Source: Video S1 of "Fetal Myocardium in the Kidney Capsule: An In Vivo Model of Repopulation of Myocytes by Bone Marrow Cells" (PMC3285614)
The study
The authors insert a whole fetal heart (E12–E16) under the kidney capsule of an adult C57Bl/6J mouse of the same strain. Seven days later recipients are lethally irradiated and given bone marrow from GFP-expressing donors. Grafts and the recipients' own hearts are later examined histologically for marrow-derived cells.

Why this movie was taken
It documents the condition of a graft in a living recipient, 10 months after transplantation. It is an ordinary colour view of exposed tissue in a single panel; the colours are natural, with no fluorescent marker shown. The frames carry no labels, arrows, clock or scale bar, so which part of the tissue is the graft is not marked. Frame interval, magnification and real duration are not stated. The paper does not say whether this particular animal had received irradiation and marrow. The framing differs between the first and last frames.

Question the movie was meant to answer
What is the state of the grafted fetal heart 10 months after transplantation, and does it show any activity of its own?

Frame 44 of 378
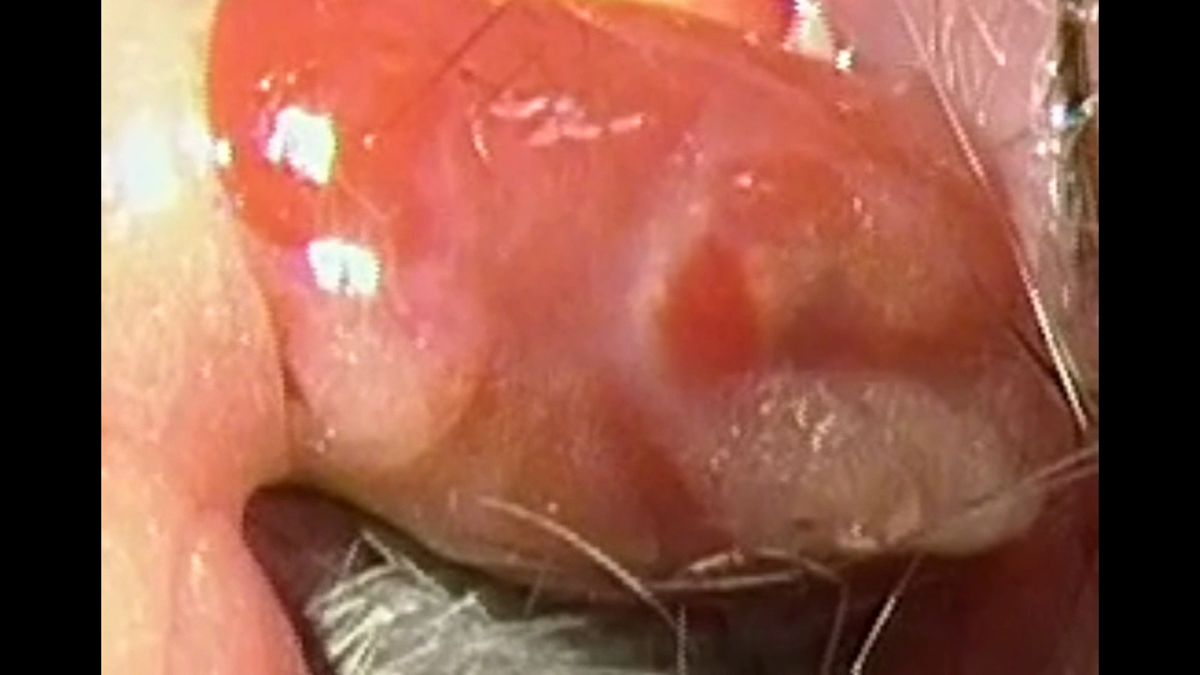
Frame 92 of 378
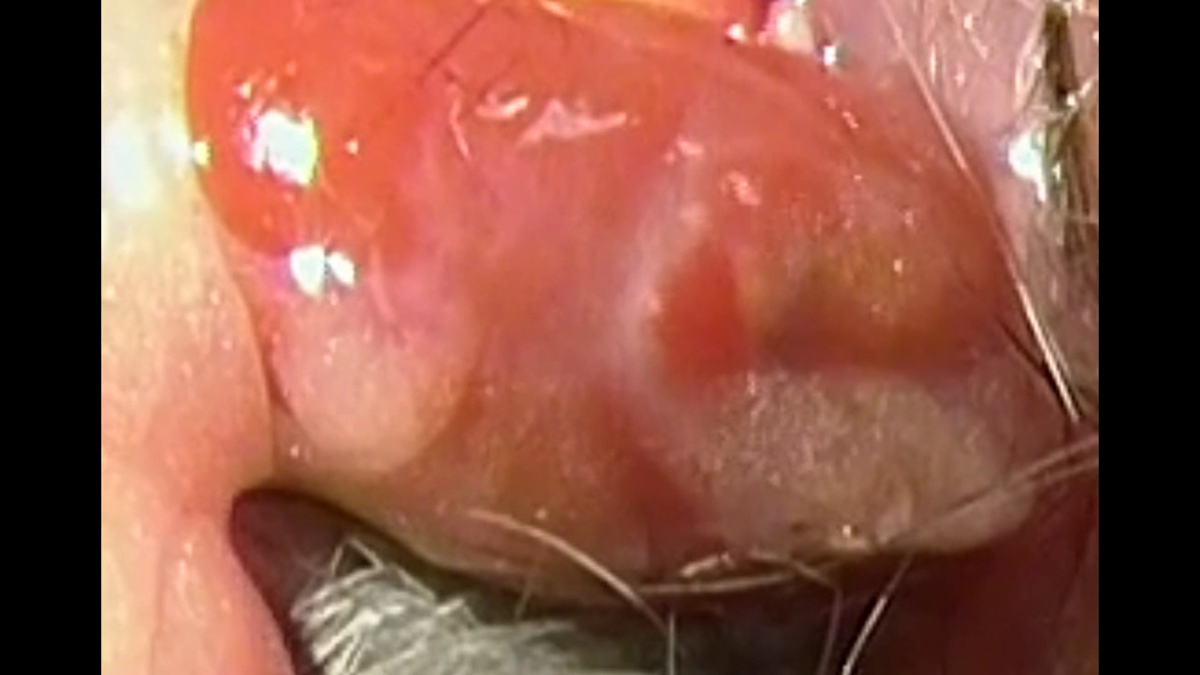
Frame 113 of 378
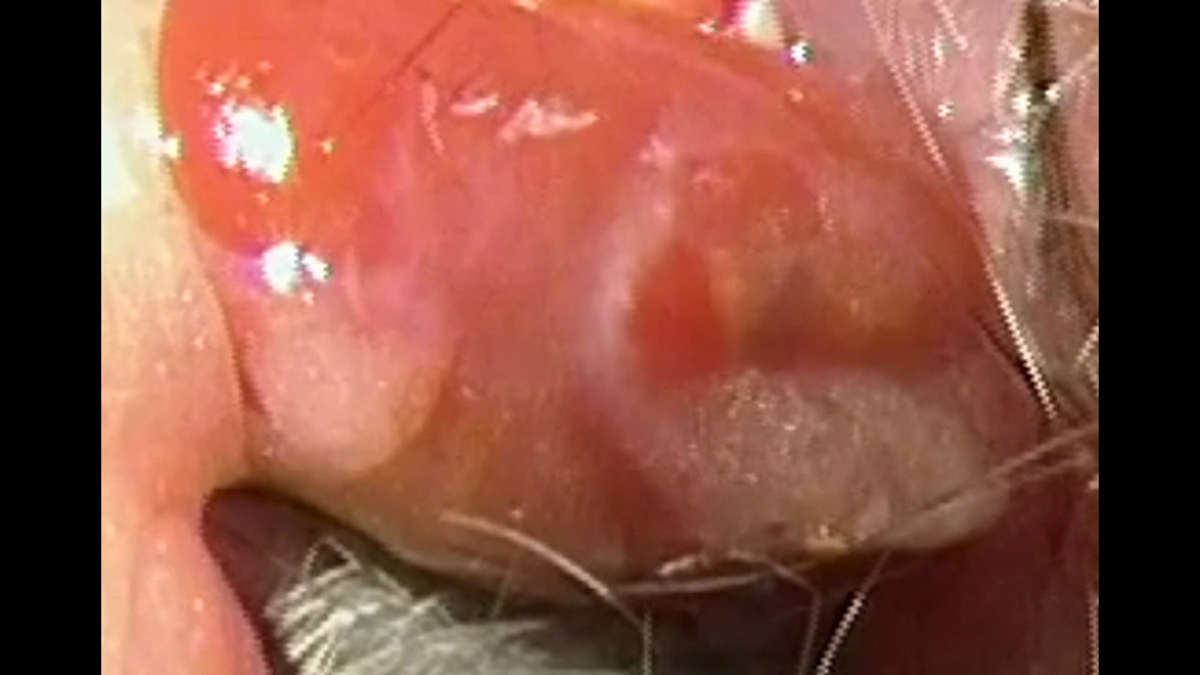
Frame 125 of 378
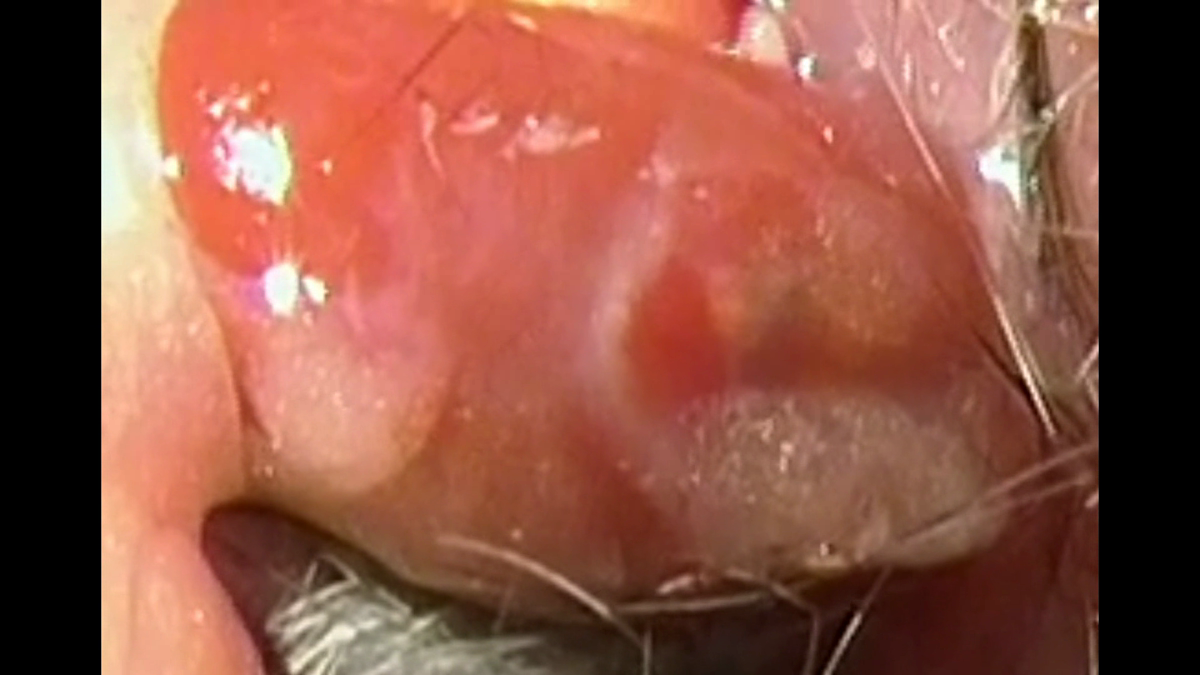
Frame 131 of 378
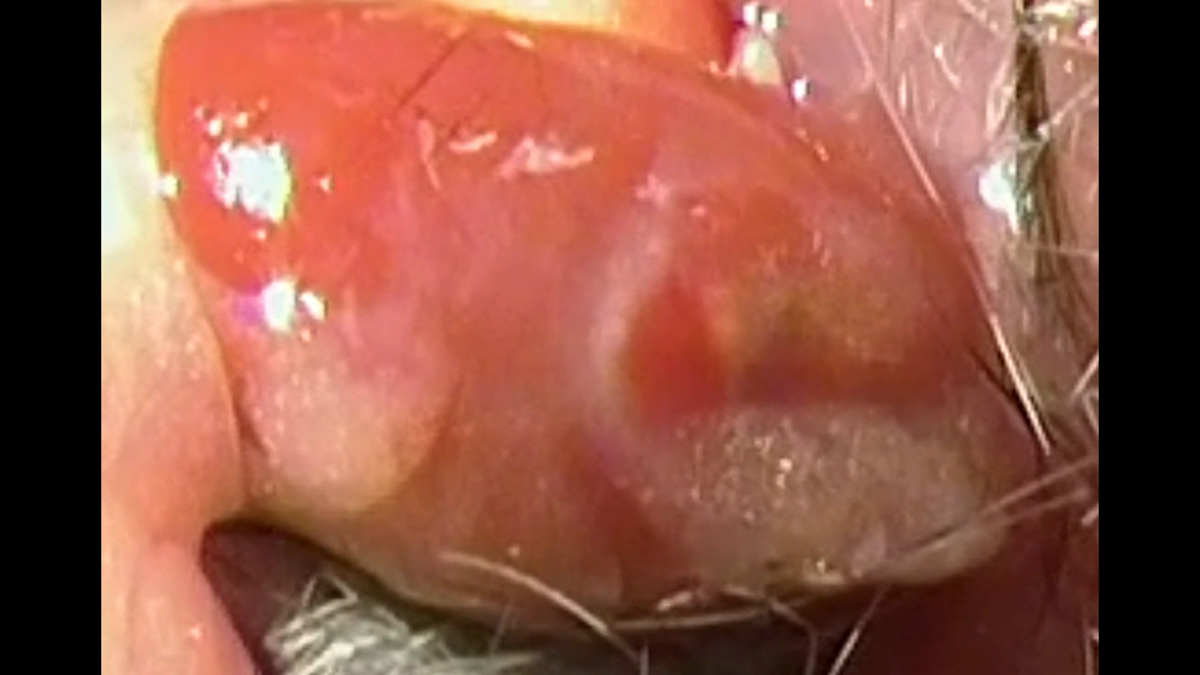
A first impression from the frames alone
Localized, uninterrupted beating of the candidate fetal heart graft 10 months after transplantation. Seen: sixteen quick squeezes at about frames 25 to 365, every 22 to 24 frames with no missed beat. The two sides of the pocket converge while the large red end and pale lobe keep their form. Established: myocardium can pace itself without nerves, and a graft without surgical vessel connection depends on ingrown vessels. Inference: pacing cells, coupling, contractile fibres and a working blood supply have all lasted most of a year in muscle that probably does little pumping. Tissue identity is not marked in the movie.

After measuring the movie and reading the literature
Grafted fetal mouse heart beats after ten months
In one mouse, a fetal heart placed under the kidney capsule squeezes sixteen times in a row ten months later, at a steady pace different from the breathing-like movement around it, as the authors themselves reported.

What the movie cannot give comes first. There is no electrical recording, no host ECG, no breathing trace and no second movie, so the cause of the motion rests on its form and on the paper's own figure.

The first reader saw correctly. The patch of pale rim, red pocket and yellowish tissue jerks 16 of 16 times expected, at frames 24 to 364, every 21 to 25 frames. The rim moves inward in 16 of 16 beats and both walls converge at onset in 15 of 16. My first registration used a window that included the graft, so I repeated it on kidney alone. Motion then exceeds the rest period in 15 of 15 beats for rim, top and yellow patch, and 14 of 15 for the pale lobe beside the pocket, but only 6, 10 and 8 of 15 for distant lobe, kidney and flank, none significant. 'Localized' therefore includes the neighbouring lobe, and slight rocking of the organ is not excluded.

The red pocket shrinks in 15 of 15 measurable beats at the strictest threshold. At the middle threshold one beat shows no fall, and at the loosest the controls overlap. The direction is sound; the size, 5 to 16% at the median, is soft.

Breathing was the main rival. Away from the patch there is a second, breathing-like rhythm near 15.0 frames, with 20 of 23 peaks on its lattice and four of five regions agreeing; the fifth and the flank gave about 16.3. The patch runs at 22.6 frames instead. The ratio is close to three to two, but the phase drifts, an unlinked series does as well in 22% of simulations, and the breath times were partly hand-completed. I claim no coupling.

That the patch is heart muscle is the paper's evidence: Figure 1A is the same field with arrows on the moving rim, and the section is troponin T positive with vWF-lined channels. Pacing cells, coupling, perfusion, pumping and unbroken function for ten months were not tested here.

The finding is in print. The paper states that grafts beat at about 70 per minute from two weeks to twelve months, cites this video, and uses it as proof of survival. At an assumed 29.97 frames per second my period is 79 per minute. The other figures add nothing on beating rate. The nearest work by others, human stem-cell heart layers at the same site, reports six weeks. What remains new is measurement only, in one animal.

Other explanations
(1) Host breathing moves the patch, 1-2%. No breathing trace, so the second rhythm is only breathing-like. It has period 14.99 +/- 0.02 frames; 20 of 23 detected peaks fall on that lattice, and 4 of 5 kidney/left-lobe regions peak at 14.96-15.02. AGAINST a clean reading: the fifth region peaks at 16.3 and the flank at 16.25, and 3 of 23 peaks are off the lattice. Either way the beat period is absent from those regions and beats do not keep a single phase of that rhythm (R 0.06-0.09).
(2) Host arterial pulse, under 1%: mouse heart rate (established knowledge) would give a period of a few frames; none dominates the graft.
(3) Camera shake or registration, under 1%: shake is real, and the first registration window included the graft. With kidney-only registration the rhythm stays in the patch (15/15) and not in controls (6/15, 10/15, 8/15).
(4) Weak 3:2 entrainment to the breathing-like rhythm, 3%: see novel_case. Evidence mostly against.

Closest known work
PMC3285614 (opened, source) is the nearest: same movie, tissue and claim. Left as new: only numbers (16 onsets, interval spread, convergence, separation from the second rhythm). PMC10297973 (opened): human iPSC heart-cell layers under the SCID mouse kidney capsule keep coordinated contraction for at least 6 weeks; same site, different cells, much shorter. PMC8811174 (opened): human iPSC tubular heart tissue around mouse abdominal aorta/vena cava, beating after explant at 1 month; different site and tissue. Beating fetal heart grafts in ear or eye are recalled from memory only; searches did not find them.

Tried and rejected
Patch-wise amplitude map at the beat period: swamped by tracking failures at flank and glare. Kymographs: beats visible but not clean. First registration included the graft; repeated without it. 3:2 locking: not supported. Rim-before-yellow lag: repeatable (15/16) but about one frame, on interlaced handheld video with moving glare; it could be slow relaxation or passive recoil as well as conduction, and was not pursued as a claim. One library call failed and was rewritten.

